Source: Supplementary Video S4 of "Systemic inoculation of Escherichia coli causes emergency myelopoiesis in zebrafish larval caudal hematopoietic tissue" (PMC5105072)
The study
The authors inject DsRed-labelled, non-pathogenic E. coli into the bloodstream of 2-day-old zebrafish larvae, near the ear, and test how blood cells in the caudal hematopoietic tissue (CHT) respond. The CHT is a transient blood-forming site in the tail, between the caudal artery and caudal vein.

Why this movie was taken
It follows neutrophils in the CHT of a living, anaesthetised, infected Tg(lyz:eGFP) larva from about 1 to 1.5 days after injection; Video S3 is the control. Green is eGFP in lyz-expressing neutrophils; red is DsRed E. coli. Single panel, confocal, 20x objective, one image every 5 min according to the methods. The printed clock runs from 00:00 to 10:59, read as hours:minutes from the start of imaging. Scale bar probably 20 µm (given for the matching figure). Number-letter labels such as 8a and 8b were added by the authors to mark individual green cells. Vessels are not labelled.

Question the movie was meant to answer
How do the neutrophils in the CHT behave over this period after infection, in number, position, brightness and origin?

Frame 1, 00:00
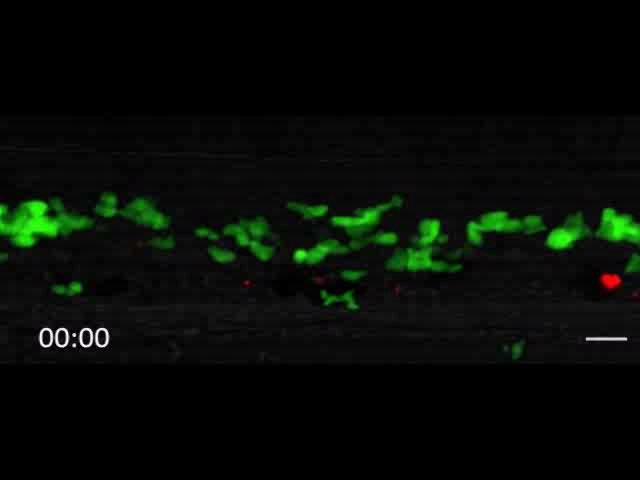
The caudal hematopoietic tissue is a niche of stromal and endothelial cells between the caudal artery and vein, where stem and progenitor cells lodge, divide and differentiate. Its neutrophils switch on lyz, a lysozyme gene, as they mature, so eGFP marks committed cells while earlier progenitors, vessels and many macrophages stay unseen; in other work, lyz reporters also label a subset of macrophages [PMC1877083], so a few eGFP cells may not be neutrophils. Neutrophils can be held here as a reserve or leave through tissue and blood. In other studies, infection drives extra neutrophil production through signals such as Gcsf [PMC6020294]. This movie can test whether the local pool changes by division, new lyz expression, arrival or departure.

About a day after injection, the tissue already holds a substantial pool: dozens of neutrophils, many touching, form a broken band along the tail. Their eGFP varies severalfold, which may reflect different maturity, though overlap and depth also contribute. Some cells are rounded, others elongated; a branched one on the ventral side of the band has the shape of a crawling cell, and another lies apart, probably in the ventral fin. DsRed bacteria remain as one bright clump and a few faint specks, mostly away from neutrophils, so little of the load is visible here. The clump may sit inside an unlabelled macrophage. Without the control, one frame cannot show that this pool has expanded.

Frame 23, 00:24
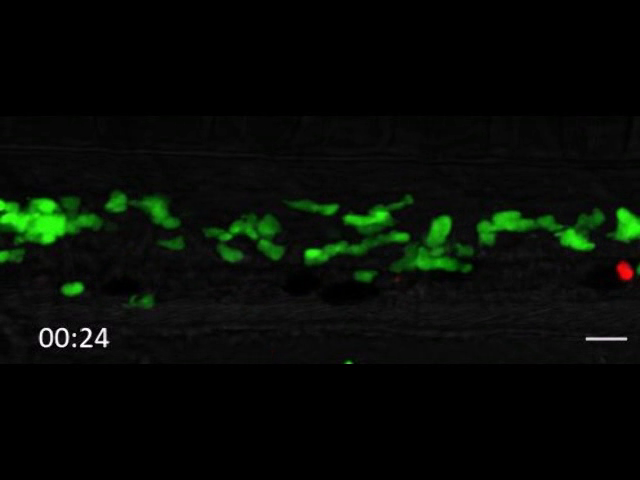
The pool appears to gain a cell by division of a neutrophil that already expresses lyz. In the dorsal band near the bacterial clump, a bright oval cell rounds up by 00:09, splits into two bodies at 00:14, and by 00:24 these have spread while still touching. Rounding, splitting and re-spreading within minutes fit mitosis, though a dimmer neighbour overlaps them. Both products stay bright, as expected if they share inherited eGFP. Mature neutrophils normally no longer divide, so this is probably an immature, lyz-positive one. A single division cannot show that infection raised the rate.

Most of the pool stays in place, as retained cells would. The branched ventral cell instead appears to crawl along the tail, roughly 65 µm in the first 9 minutes, rounding and re-extending as it goes. The isolated fin cell is gone by 00:04. Neither shows a clear response to bacteria: the DsRed clump persists without neutrophils converging on it.

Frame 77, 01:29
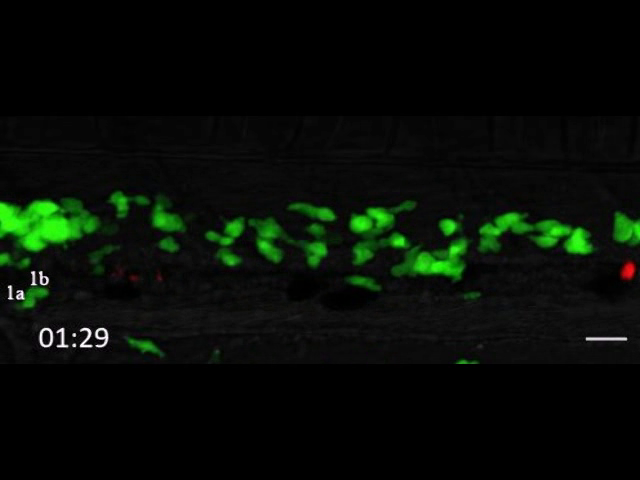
The pool may gain another cell by division. Ventral to the band, the cell the authors number 1 is a compact, bright ball from 00:59 to 01:14, dims at 01:19, then by 01:24–01:29 is two touching, dimmer bodies labelled 1a and 1b. This fits mitosis of an immature, lyz-positive cell, although a crawling cell that constricts would look similar. Cell 1 is probably the rounded ventral cell seen at 00:24, which holds its place until 00:49 and then shifts about 20 µm.

Some neutrophils now appear to carry bacteria, so the lack of response noted earlier applies only to the clump, which remains unattended. DsRed lies within a cell in the central band at 00:54 and within an elongated cell dorsal to it at 01:04, possibly the same one; it is gone by 01:14. Ventral to the band, DsRed specks are already gathered at 00:49 before a dim cell reaches them at 00:54; a bright, rounded neutrophil presses against them from 00:59 to 01:09, and most specks are still there when it moves off. Two other cells nearby hold DsRed at 01:14–01:19. Phagocytosis would explain this, but superimposed cells could look similar.

Most band cells stay put while a central chain loosens into separate cells, and elongated neutrophils come and go in the probable fin. Such traffic makes simple counts a poor measure of production.

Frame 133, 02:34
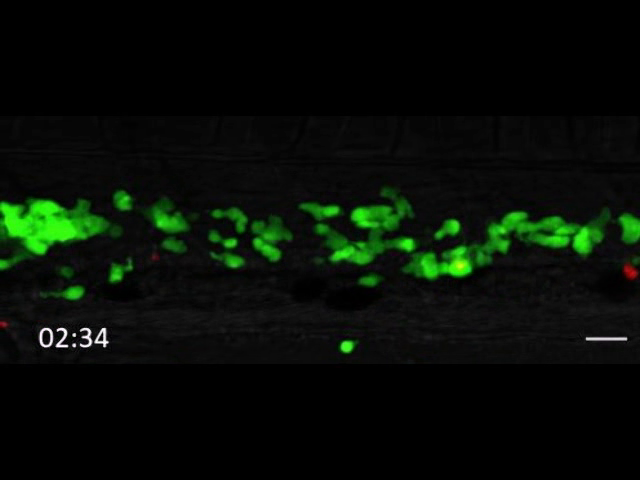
Neutrophils in the ventral part of the band now give stronger evidence of carrying bacteria. From 01:44, DsRed overlaps eGFP there and shuttles back and forth over about 35 µm of the band, sitting in a rounded neutrophil at 02:09 and in a bright, rounded cell at 02:34. Shared movement favours phagocytosis over chance overlap, though a hidden macrophage remains possible. Another DsRed body, without eGFP, lies ventral to the band at 02:09; at 02:14 DsRed appears instead in one end of the tailed neutrophil about 14 µm away, and by 02:19 an eGFP-negative body is again separate and creeping off at about 2 µm/min. That suggests an unlabelled phagocyte, probably a macrophage, and perhaps a brief contact with the neutrophil. The stationary DsRed clump, still fully in view, holds less than half the DsRed it had at 00:00, so its bacteria may be being digested, unless it is sinking out of focus.

The local gain from cell 1 is not secure. 1a and 1b are joined by a thin bridge at 01:39, but at 01:44 a single tailed cell holds about as much eGFP as both together, so one crawling cell may have constricted, or the two overlap.

Most band cells stay, while a fin neutrophil seems to crawl at about 3 µm/min, then stops and rounds by 02:19; whether it is pausing, dividing or dying is unclear.

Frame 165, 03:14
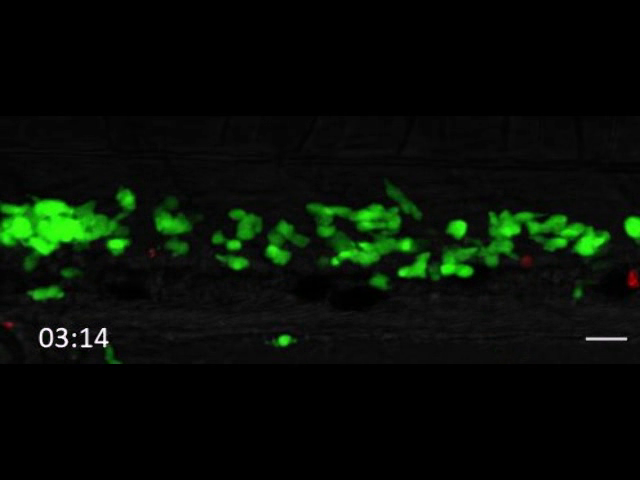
Neutrophils on the ventral side keep crawling and changing direction, so the pool is being rearranged without any clear division. The branched cell there last appears at 02:49. By 02:54 a similar neutrophil touches the edge of the dense group about 18 µm away, its thin tail trailing back toward that site, and by 03:14 it is compact and bright. One cell probably joined the group, its brightness rising through rounding rather than new lyz expression. The tailed neutrophil stays put until 02:54, swaps its tail to the opposite side by 02:59, then moves about 20 µm in 5 minutes, as if front and rear had reversed.

The case for bacteria inside a neutrophil weakens. DsRed travels with eGFP about 35 µm along the band until 02:59, but stands alone from 03:04. The neutrophil may have released its cargo or lost its eGFP by dying; alternatively, a superimposed macrophage carried it throughout.

The rounded fin cell is gone by 02:49; the one at 03:14 may be different.

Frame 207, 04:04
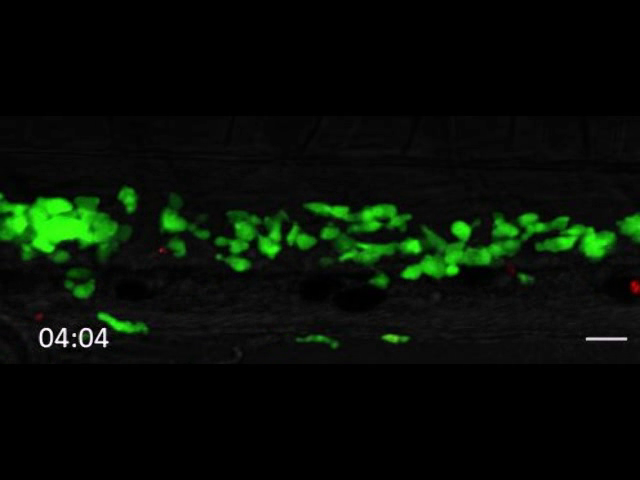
Neutrophils now patrol the probable ventral fin more actively, and the extra cells there come from migration rather than division. A bright neutrophil enters at the ventral edge and crawls toward the band at about 2 µm/min, before a second, spindle-shaped cell appears beside it at 03:44. Farther along, a rounded fin cell stays still until 03:39, gives way to an elongated cell about 18 µm off at 03:44, is rounded in its old place again from 03:49 to 03:59, and is replaced by an elongated cell at 04:04. If this is one cell, it alternates pausing with short excursions, which makes death unlikely.

A further neutrophil arrives from the ventral edge and settles in the fin from 03:49 to 04:04. DsRed overlaps its eGFP throughout, unlike in the other fin cells, so it probably carries bacteria it has engulfed, although it might be a lyz-positive macrophage.

In the band, long thin cells bridge neighbouring groups at 03:39–03:44, then shorten as neutrophils fill the central gap, so retained cells exchange places locally. The bright cell beside the dense group is lost from view after 03:29, and dimmer cells emerge nearby, perhaps uncovered by movement or expressing less lyz.

The DsRed body that stood alone at 03:04 remains without eGFP, as does the speck near the dense group, fitting unlabelled macrophages. A neutrophil lies beside the first at 04:04, without visible uptake.

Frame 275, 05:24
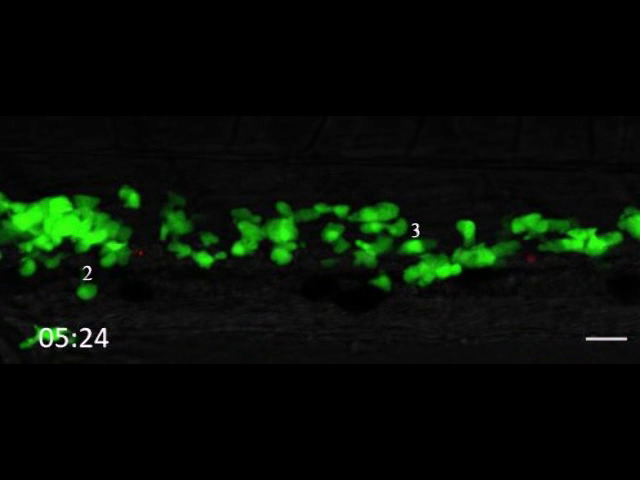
The neutrophil pool changes mainly by traffic this hour, while two lyz-positive cells stay put in a way that makes them candidates for division. Cell 2, ventral to the dense group, shifts only a few micrometres as the small neighbours touching it at 04:04 separate and move off; by 05:24 it is round. Cell 3 holds its place in the band as a compact, bright body. Both may be rounding for mitosis, but neither has split, and resting neutrophils can look the same.

The fin shows the opposite behaviour: its elongated neutrophils crawl in and out across the ventral edge, one possibly covering about 40 µm between 04:29 and 04:44, and only one or a few, near the clock, remain by 05:24. One fin neutrophil holds DsRed at 05:04–05:09, so it probably carries bacteria on patrol.

A faint, eGFP-negative DsRed body creeps about 15 µm toward cell 2 and touches it at 04:24, then fades without clear uptake; a small body with both signals lies beside the cell at 04:59. The bright DsRed clump, much dimmer than at the start, is gone by 05:09. The whole tissue has slid along the tail by about as much as the clump, so drift carried it to the field's edge; it neither clearly crawled away nor can be said to have been destroyed. The eGFP-negative DsRed body ventral to the band wanders about 15–20 µm and back, further fitting a macrophage.

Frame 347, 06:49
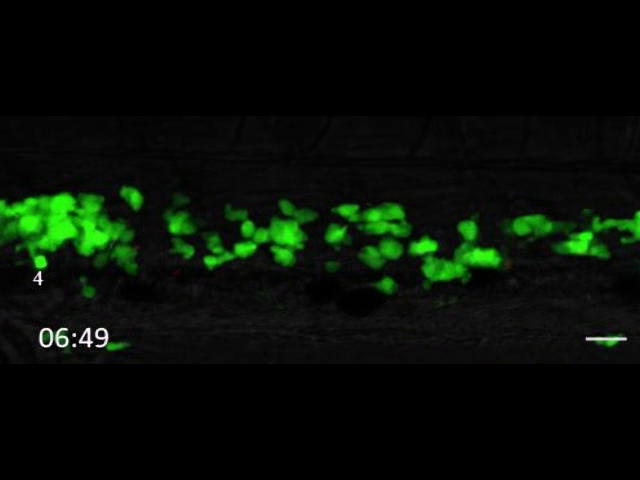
The pool gains at least one cell by division of a neutrophil that already expresses lyz, and probably a second. Cell 3 rounds into a bright ball by 05:59–06:09, is two similar touching bodies (3a, 3b) at 06:14, then spreads out in the same place. Rounding, an even split and re-spreading, with eGFP kept in both halves, make this the clearest mitosis so far, and suggest that some lyz-positive cells remain immature enough to cycle within the niche.

Cell 2 is a round ball until 06:04 and at 06:09–06:14 is two smaller, touching bodies, 2a and a dimmer 2b. About half of the parent's eGFP and area stays in 2a, as an even division would leave; 2b then fades from 06:19 toward the dense group, so it probably moved away or out of focus. Fragmentation is less likely, though 2a also shrinks and dims by 06:49. Cell 4 is bright and compact beside the dense group by 06:19 and has not split.

A bright DsRed clump enters the probable fin at 05:49 touching a neutrophil, then wanders about 20 µm and back without visible eGFP before leaving by 06:29–06:34. A macrophage probably carries it. It is far brighter than the earlier, faded clump and enters more than 100 µm from where that one was lost, so it is probably a different one.

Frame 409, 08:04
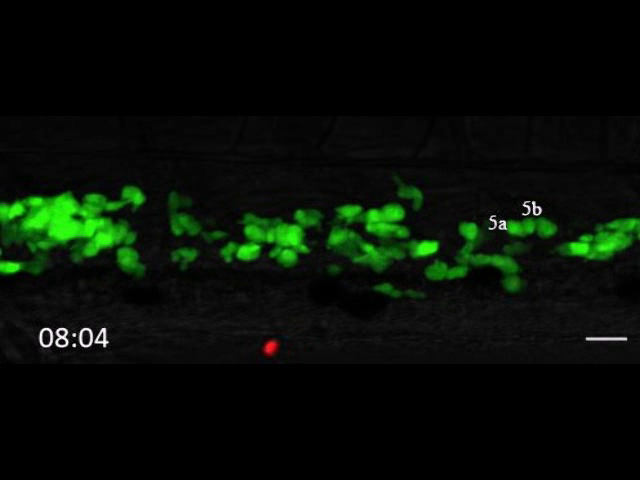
Lyz-positive neutrophils keep adding to the pool by division. Cell 5, in a sparser part of the band, holds its place, rounds into a bright ball by 07:34–07:44 and is two similar bodies (5a, 5b) by 07:49, still side by side at 08:04. Like cell 3, it fits mitosis of an immature cell whose daughters stay in the niche. Cell 4, a small bright ball at 06:44–06:49, is drawn out and L-shaped at 06:54, when the authors mark 4a and 4b, and two bright bodies at 06:59–07:04. By 07:14 one bright cell lies at the field's edge with thin, dimmer cells beside it. Division is possible, but the stretched shape and the nearness of the edge mean that a neighbour crawling in could mimic it, and the daughters' fates are unclear.

The fin nearly empties of neutrophils. One branched cell at 07:39 lies about 25 µm from a DsRed clump, and at 07:44 a thin, faint cell lies about 10 µm from it, without visible contact or uptake. The clump has entered from the ventral edge and creeps at just under 1 µm/min without eGFP, again fitting a macrophage carrier.

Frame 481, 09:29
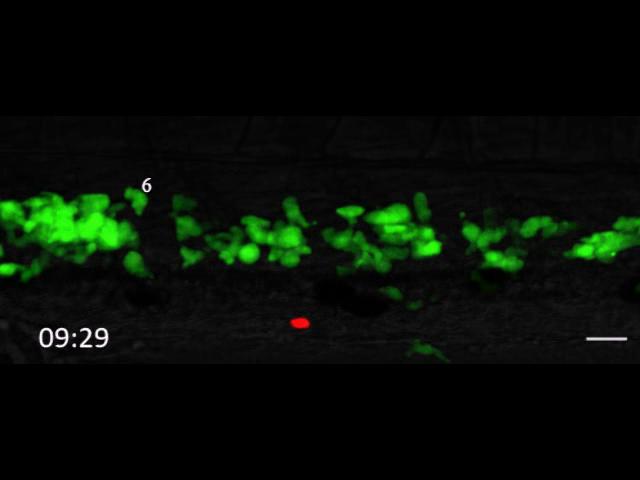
The neutrophil pool is reshuffled over this interval, without a clear new division. The products of cell 5 change from two rounded bodies to overlapping, elongated cells in the same place, supporting mitosis with daughters kept in the niche. Cell 6, at the dorsal edge of the dense group, stays put but is bean-shaped rather than round, so it is only a candidate. A second body touches a stationary, very bright central cell at 09:29; a neighbour crawling in is as likely as a split.

Two neutrophils ventral to the band separate from 08:44 and are gone from that place by 09:29, probably by migration. Fin patrol resumes briefly at 08:19 and 09:29, but without contact with bacteria. The DsRed clump moves along the fin, reverses after 08:44 at about 2 µm/min, then slows, still without eGFP. Its stop-and-turn movement further fits a macrophage carrier.

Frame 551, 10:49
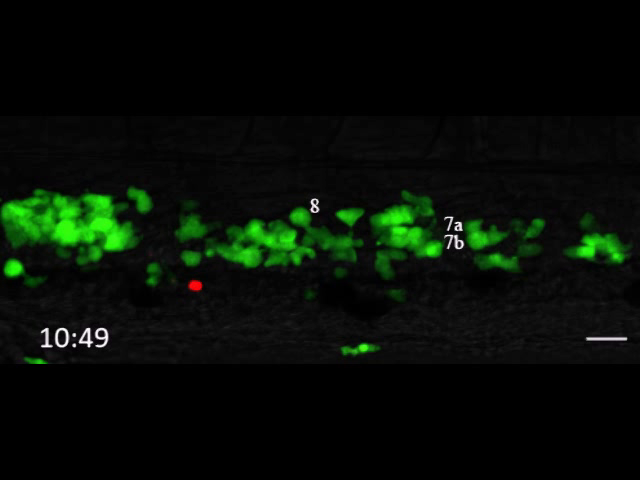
Lyz-positive neutrophils keep dividing within the niche late in the recording, and cell 6, only a candidate before, gives one of the clearest examples. At the dorsal edge of the dense group, it changes from a bean to a round ball at 10:14–10:24, is two touching bodies (6a, 6b) of similar brightness at 10:29–10:34, then spreads in place as a bent, two-lobed mass by 10:39. Total eGFP is kept through the split, as inheritance by two daughters predicts. Cell 7 is less certain: it draws in from an irregular outline to a bright oval by 10:39 and is labelled 7a and 7b from 10:44, but overlapping cells hide any clean boundary. Cell 8 keeps its place, loses its tail and is round by 10:44–10:49, perhaps entering mitosis. Ventral to the dense group, a large, dim round cell without a label is replaced at 09:59 by two unequal, brighter bodies; division, fragmentation and overlap all remain possible.

Fin neutrophils still come and go, without visible contact with bacteria. The DsRed clump approaches the band, resting for up to half an hour and then covering about 20 µm in 5 minutes at 10:14–10:19, while a smaller DsRed body crosses nearby and is gone by 10:29. Both lack eGFP, again fitting macrophage carriers rather than neutrophil uptake.

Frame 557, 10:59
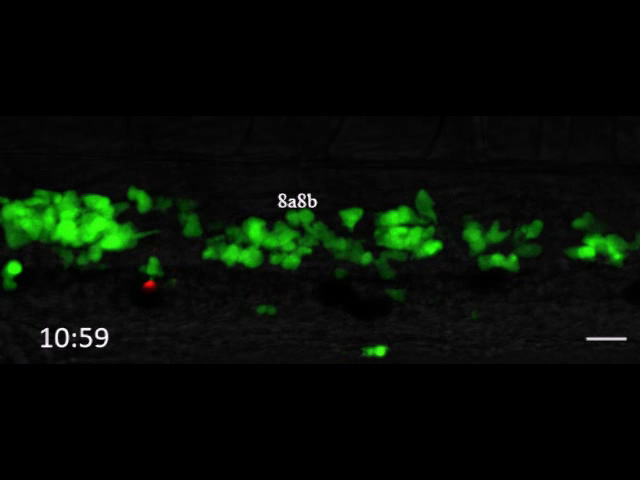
A neutrophil that already expresses lyz divides in the niche, one of the clearest mitoses in this movie. Cell 8, still a single round ball at 10:54, is two smaller touching bodies of similar brightness (8a, 8b) in the same place by 10:59. An even split with eGFP in both halves fits an immature cell near the end of cytokinesis.

The DsRed clump moves about 11 µm, then 15 µm, in successive 5-minute steps and reaches a small neutrophil ventral to the band. That neutrophil barely moves, so the probable macrophage carrier seems to come to it. Less DsRed is visible at contact, but focus, overlap or transfer could explain this; uptake is not shown.

A faint two-lobed cell appears between band and fin, probably by migration or a focus change. Together with cells 3, 5 and 6, cell 8 supports local production alongside traffic, but this larva alone cannot show whether infection raises the division rate.

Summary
The caudal hematopoietic tissue both makes and holds neutrophils. Some lyz-positive cells remain immature enough to divide there, while others crawl within the niche or patrol nearby tissue. At 00:00 the band already held dozens of neutrophils. An unlabelled cell probably divided at 00:09–00:24, and the clearest later splits are cells 3 (06:14), 5 (07:49), 6 (10:29) and 8 (10:59). Daughters kept their eGFP and initially stayed side by side. Cell 2 probably divided (06:09), leaving about half its eGFP in one daughter; cells 4 and 7 remain uncertain, and cell 1 is doubtful because its two bodies became one again. Meanwhile, neutrophils shuffled within the band, and a few entered and left the probable ventral fin, most actively at about 03:00–06:00.

Most visible DsRed bacteria travelled without eGFP, probably inside macrophages. Neutrophils did not mass around them, but a few seem to have carried some: one in the band (01:44–02:59) and fin cells at 03:49–04:04 and 05:04–05:09. The first clump lost more than half its DsRed by 02:30 while in view, and another reached a neutrophil at 10:59.

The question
The movie answers this partly. Origin is clearest: at least some neutrophils arise by local division of lyz-positive cells (05:59–06:14, 07:39–07:49, 10:24–10:34, 10:54–10:59). Position is also clear: most stay in the band, while a minority migrate. Number is less certain. In one stretch of central tissue, followed as it drifts, the area filled by eGFP grows by about half up to 04:15 and then stays level, while the sparser end thins after 03:00. That growth comes before most of the clear splits, so arrival, spreading, brightening or focus must contribute. Tissue drift of about 20 µm along the tail also brings more of the dense group into view. Mean brightness rises only modestly, and no cell shows clear new lyz expression.

The control larva (Video S3) shows only about 7–13 eGFP bodies at a time, yet one cell divides clearly (01:39–01:44) and a second is labelled as dividing. Division of lyz-positive cells therefore does not need infection. The infected larva has a far larger pool from the start, but with one larva each, and fields that may not match, neither a higher rate per cell nor infection as the cause is shown.

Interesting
1. Division and patrol appear separate: the clear splits occur in stationary band cells, while fin cells crawl without clear division. This could reflect maturation from cycling to migratory cells. I am moderately sure of the pattern, less of its cause. Photoconverting single cells and combining lyz with a cell-cycle reporter would test it.

2. Slow, eGFP-negative carriers hold most visible bacteria, pausing and reversing; one carrier's bacteria reach a neutrophil at 10:59. Macrophages become laden with E. coli after bloodstream injection in other work [PMC4073276], so a macrophage carrier is likely; transfer to neutrophils is speculative. DsRed-bearing eGFP cells could also be lyz-positive macrophages. An mpeg1 reporter with faster three-dimensional imaging, then macrophage depletion, would test these ideas.

3. DsRed moves with eGFP until 02:59, then stands alone from 03:04. The neutrophil may have released bacteria or died, or may have overlapped a macrophage. My confidence in any one explanation is low. Membrane and death reporters, imaged every 30 seconds, could distinguish them.

